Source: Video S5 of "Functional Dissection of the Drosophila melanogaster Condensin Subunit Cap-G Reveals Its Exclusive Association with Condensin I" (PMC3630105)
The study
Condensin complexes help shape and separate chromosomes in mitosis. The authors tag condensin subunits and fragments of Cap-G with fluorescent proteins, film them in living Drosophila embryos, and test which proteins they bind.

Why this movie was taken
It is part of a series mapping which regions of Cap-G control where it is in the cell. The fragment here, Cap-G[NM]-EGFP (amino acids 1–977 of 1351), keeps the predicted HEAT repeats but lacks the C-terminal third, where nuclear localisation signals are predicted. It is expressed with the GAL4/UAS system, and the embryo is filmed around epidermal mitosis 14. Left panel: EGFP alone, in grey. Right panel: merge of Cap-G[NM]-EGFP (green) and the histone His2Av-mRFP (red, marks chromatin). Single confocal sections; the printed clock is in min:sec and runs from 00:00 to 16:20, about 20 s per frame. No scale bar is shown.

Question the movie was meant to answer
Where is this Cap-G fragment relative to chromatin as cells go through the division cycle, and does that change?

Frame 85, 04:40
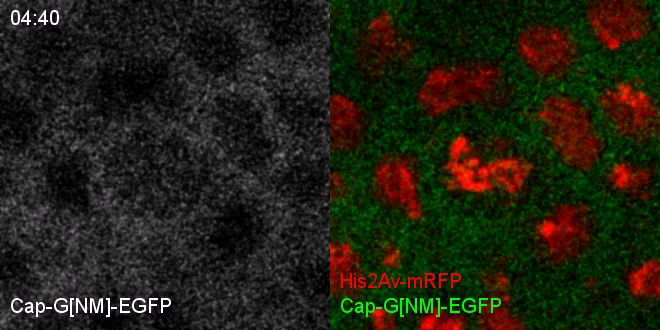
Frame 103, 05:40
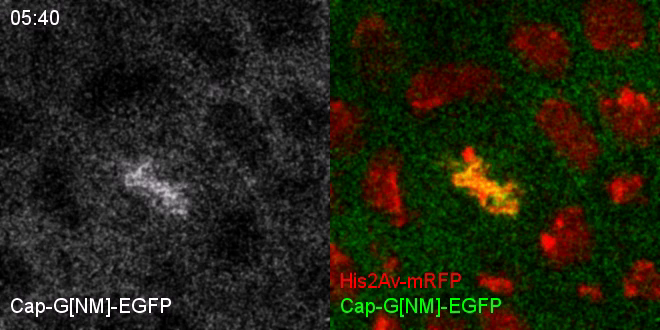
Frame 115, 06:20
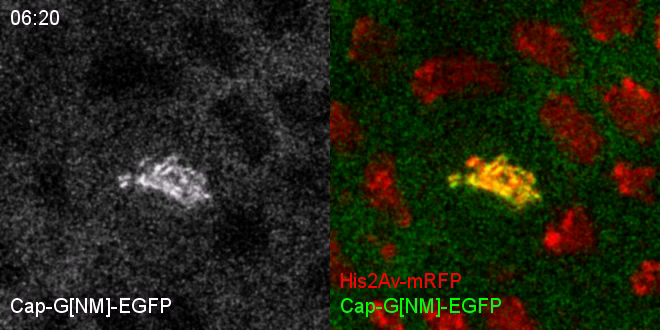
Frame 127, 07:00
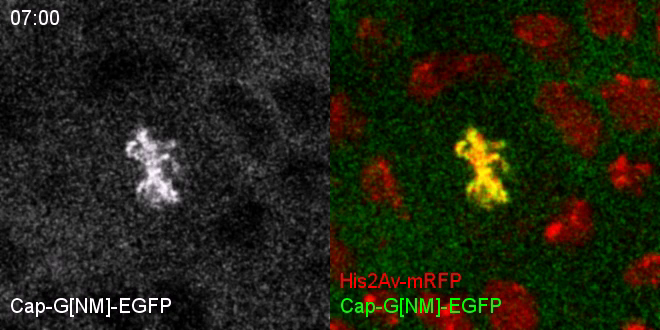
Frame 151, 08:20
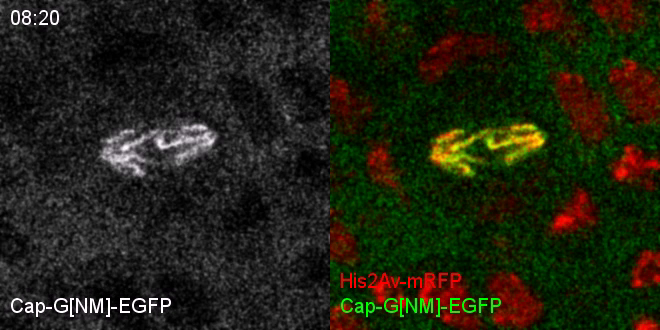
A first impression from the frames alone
Cap-G without its C-terminal third loads onto mitotic chromosomes only after the nuclear barrier opens. Seen: EGFP is excluded at 04:00, mixed in without enrichment at 04:40, slightly above cytoplasm on chromatin at 05:00, strong by 05:40, and still traces arms in anaphase. Neighbouring nuclei exclude it throughout. Inference: residues 1-977 are enough for mitotic chromatin association, and the missing part supplies interphase nuclear import or retention, so access gates the start of loading. Alternative: mitotic phosphorylation switches on binding at about the same time. Endogenous Cap-G may also be present, so the movie does not show that the fragment works in an intact complex.

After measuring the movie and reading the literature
Truncated Cap-G binds chromosomes after the nucleus opens
In the one dividing cell filmed, a shortened condensin protein stays outside the nucleus until the nuclear barrier fails, then builds up on the chromosomes over about three minutes, as the authors themselves reported from this same cell.

The first reader saw correctly, in the one dividing cell the movie contains. Cap-G[NM]-EGFP is kept out of the prophase nucleus, at about a quarter of the cytoplasmic level at 04:00. Between 04:20 and 04:40 the nucleus fills to about three quarters of cytoplasm without a chromatin pattern. Chromatin is 1.2-1.5 times cytoplasm at 05:00 in 8 of 8 analysis settings, 2.5-3 times at 05:40 and 5-6 times at 07:40, and arms are still traced at 08:40. Neighbouring nuclei stay dark in 240 of 244 measurements; three exceptions are the burned-in label and one is a small red object. Both daughters become dark again. The cell's cytoplasm loses about a third of its signal while distant cytoplasm does not, which fits transfer onto chromosomes (inference).

What cannot be decided comes first: whether access causes the timing. I found no NLS-tagged NM, import reporter or kinase test in what I read, and the movie cannot supply them. The interpretation is therefore only partly supported. Shown by the paper: residues 1-977 pull down Cap-D2 and Barren as full length does, associate with mitotic chromatin, and support viability; the missing third carries nuclear localisation. Contrasts agree: full-length Cap-G is nuclear and loads in prophase, SMC2 is excluded and late. Access probably sets the earliest start (about 75%). It is not enough: the nuclear C fragment and the evenly spread NM4 do not load in early mitosis, and most loading here follows near-equilibration, with a half-time about 65-85 s after influx. Partner arrival or mitotic activation may set that pace; Cap-D2 and Barren load earlier than NM, which counts against simple co-arrival.

The caveat about endogenous Cap-G is answered in print: NM is absent from prophase chromatin in fixed embryos of NM-rescued mutant mothers and excluded from egg-chamber nuclei. Two proposed checks, co-precipitation and rescue, were already done.

None of this is new. The paper gives the 20-40 s delay in words, lists 'prometaphase' in Fig 2A, and prints this very cell in Fig S3. Human condensin I is likewise described as gaining access at breakdown, and egg-extract work shows a mitotic switch independent of the membrane.

I add one loading curve from one cell at 20 s resolution. Its resemblance to SMC2 timing compares different cycles and has no matched full-length control, so it is only a lead. The finding is real and already the paper's own conclusion; I score it low.

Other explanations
1. Mitotic kinase activity switches on binding at about breakdown. For: loading continues after access; vertebrate condensin I loading is mitosis-specific in membrane-free extract and controlled by the CAP-H N-tail. Against as sole cause: full-length Cap-G loads in prophase. About 50% as contributor, 10% alone. Untested here.
2. NM arrives with its partners. For: SMC2 is excluded and late, published half-maximum -2.5 min; NM here -2.4 to -2.8 min in 8 of 8 settings; NM is in a complex. Against: 1 cell, mitosis 14 versus syncytial mitosis 12; Cap-D2 and Barren are earlier (-3.5 min), so NM does not match all partners. About 40% as rate limit.
3. The C-terminal third itself promotes early binding beyond import. For: late-mitotic and heterochromatin binding of Cap-G[C]. Against: very weak on early mitotic chromatin. About 25%, not excluded.
4. Competition by endogenous Cap-G: excluded as the cause of prophase absence by the rescue. About 3%.
5. Focus, bleaching, saturation, bleed-through or compaction: His2Av rises 135 to about 170 while EGFP rises 16 to 156; distant cytoplasm is stable; neighbours stay dark. Below 2%.

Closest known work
Nearest: PMC3630105 (opened), the source paper: same cell, same observation, same conclusion. Left as new: only a numerical loading curve from that one cell.
PMC6028534 (opened by passages): human condensin I is cytoplasmic and 'gains access' to chromosomes after breakdown, plateauing in prometaphase/metaphase. Same rule, endogenous complexes; no Cap-G truncation in the passages read.
PMC9797191 (opened by passages): condensin I loads right after breakdown in cells, but mitosis-specific loading persists without a membrane and depends on the CAP-H N-tail: access plus activation.
PMC7260282 (opened by passages): Drosophila male meiosis, condensin subunits concentrate on chromatin after breakdown; no Cap-G[NM] found.
PMC11790958 (opened by passages): lists a human NCAPG C-terminal deletion in an ATPase assay; not import.
PMC1942118 (search result only): mouse condensin I loaded by prometaphase.

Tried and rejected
Bleaching: distant cytoplasm stays at 34-36. Saturation: at most 0.8% of mask pixels. Compaction or bleed-through: His2Av change far too small, neighbours dark. Held frames: only the 50 distinct time points used.
Results against my reading, traced: three 'bright neighbours' at 0.98-1.05 were the burned-in label and one at 0.84 a small red object; the first-pass 'other nuclei' value above 1.2 at 09:00-09:20 was the second daughter.
Threshold and reference choice: integrated half-time 334-339 s, ratio half-time 336-354 s on the clock, so the lag is not a segmentation choice.
Method check: it reports SMC2 exclusion (0.55) then loading (3.7), and nuclear full-length Cap-G (3.2 rising to 14). Ratios are not comparable across movies because display scaling differs.

